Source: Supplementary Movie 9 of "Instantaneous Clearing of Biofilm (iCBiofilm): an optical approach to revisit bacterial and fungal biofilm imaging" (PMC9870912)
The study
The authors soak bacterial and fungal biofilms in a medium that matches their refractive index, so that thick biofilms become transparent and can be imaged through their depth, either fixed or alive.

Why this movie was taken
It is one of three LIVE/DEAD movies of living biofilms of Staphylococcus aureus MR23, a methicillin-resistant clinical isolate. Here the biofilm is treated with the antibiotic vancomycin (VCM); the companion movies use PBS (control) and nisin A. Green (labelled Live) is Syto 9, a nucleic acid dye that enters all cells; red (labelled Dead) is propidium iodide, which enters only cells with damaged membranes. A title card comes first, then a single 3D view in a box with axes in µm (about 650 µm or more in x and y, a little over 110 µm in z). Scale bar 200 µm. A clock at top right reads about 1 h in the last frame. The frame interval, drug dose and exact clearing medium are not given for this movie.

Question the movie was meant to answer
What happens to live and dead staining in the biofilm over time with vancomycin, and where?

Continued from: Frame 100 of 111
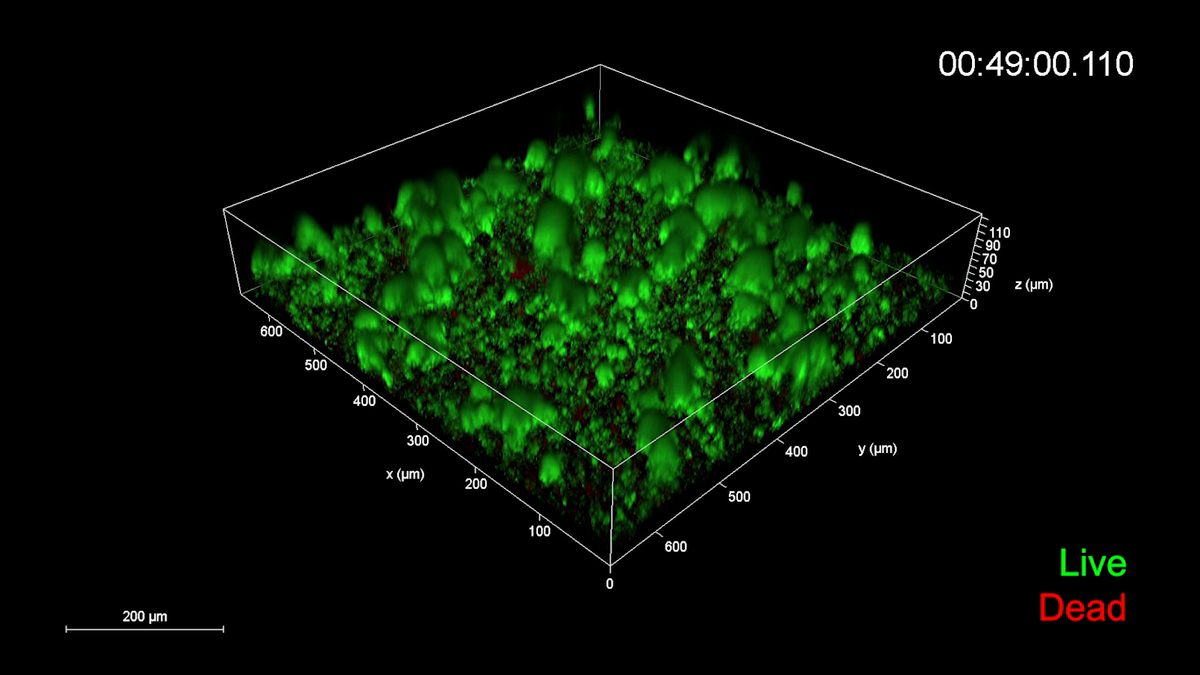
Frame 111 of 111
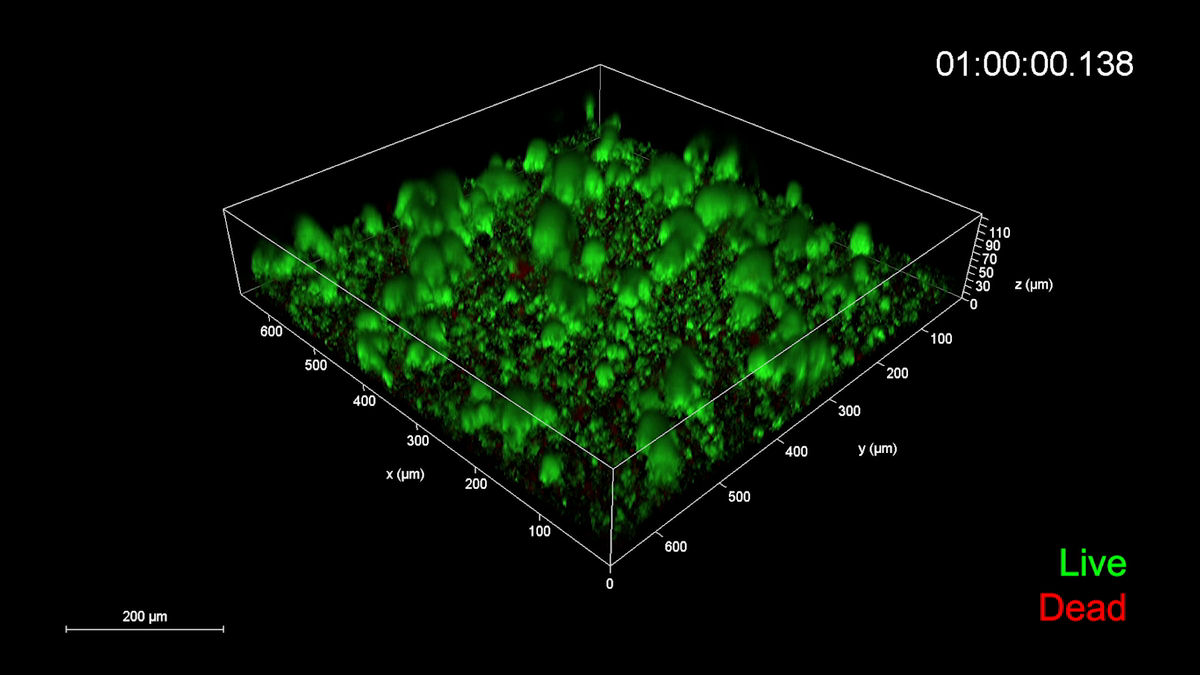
The biofilm keeps its architecture over these last eleven minutes, but its Syto 9 is not perfectly steady: the carpet loses up to about a tenth by 57 to 58 minutes and the microcolonies slightly less, before the mounds recover in the last two minutes and the carpet's clusters turn abruptly crisper. The PBS companion's carpet brightens slightly over the same period, so the late carpet dimming is a small difference from the control; one field each cannot show that vancomycin caused it. Propidium iodide spots show more clearly as Syto 9 falls, yet carpet propidium iodide itself barely rises. The second, smaller pocket beside the edge mound does strengthen modestly in place, while the main patch stays put without spreading.

After an hour on the clock, vancomycin has produced no visible front of membrane failure, either on the mounds or across the carpet. In the nisin companion, propidium iodide has by now covered the carpet and reached parts of the mounds, so the stain could have shown such failure. Slow-growing cocci probably tolerate blocked wall synthesis because they insert little new wall, and matrix may also slow drug entry. Neither mechanism is tested here. Intact membranes do not prove viability: cells could be inhibited, or damaged inside mounds where Syto 9 hides them. Regrowth counts and longer imaging would be needed to separate tolerance from delayed killing.

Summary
MR23 cocci form a matrix-bound biofilm with two visible parts: rounded microcolonies and a low carpet of small clusters. Vancomycin blocks wall assembly by binding cell-wall precursors, so it should damage growing cells most and breach membranes only indirectly. At clock zero (frame 51), Syto 9 dominates and propidium iodide marks only small carpet patches.

Syto 9 falls everywhere from the first minute, to about 70% of its starting level at 20 minutes. One carpet patch beside a tall mound meanwhile brightens modestly with propidium iodide, mostly by seven minutes, as its Syto 9 halves. From roughly 19 to 37 minutes the microcolonies regain their starting Syto 9 in their old positions, and the carpet recovers partly. Signal peaks near 46 minutes; the carpet then dims again by about a tenth. Dye or clearing-medium equilibration probably explains the recovery better than growth, because the mounds fill existing outlines. The main propidium iodide patch persists, a second small pocket appears after about 36 minutes, and the visible mound surfaces stay largely free of the dye.

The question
Within one hour of clock zero with vancomycin, most visible cells remain membrane-intact. The area where propidium iodide dominates rises about 1.7-fold by 19 minutes and ends about 1.3-fold above its start, confined to scattered carpet pockets; no front enters from the exposed surface. Frames 51, 64, 70, 88 and 111 show this.

The companions make the answer firmer. In PBS, Syto 9 also falls to its minimum at about 21 minutes and ends at nearly the same level, about 87% of the start, while the propidium iodide area rises about 1.5-fold and returns to its start. The dip and partial recovery therefore cannot be credited to vancomycin. In nisin A, the propidium iodide area rises about 18-fold and covers the carpet, so the dyes do report membrane failure in this setup. Vancomycin resembles PBS, not nisin. The movie still does not show whether cells can regrow or what lies inside the mounds; dose and drug-addition time are unknown, and each treatment is one field.

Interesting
First, the microcolonies dim and recover fully while the carpet stays about a third dimmer. Mounds in the nisin movie also rebound between about 16 and 31 minutes, whereas those in PBS recover only slightly. Dense clusters may exchange dye or clearing medium differently from the carpet. I am moderately sure this is not growth. Focal drift is unlikely, because the biofilm shifts only in the first several minutes. Constitutive fluorescent-protein cells with fixed reference beads, with and without drug, would test it.

Second, propidium iodide persists in fixed carpet pockets, as it does in PBS. These could be sites of earlier lysis that supply matrix DNA. I am fairly sure of their position but unsure of their content. DNase treatment, a stain for extracellular DNA and an autolysin (*atl*) mutant would help separate dead cells from free DNA.

Third, after about 46 minutes the carpet loses Syto 9 again, while the PBS carpet keeps brightening, and one small pocket gains a little propidium iodide. This could be an early drug effect, loose cells dispersing, or a difference between fields. My confidence in any one cause is low. Replicate fields followed for several hours, with cell counts and DNA measured in the outflow, would distinguish these.

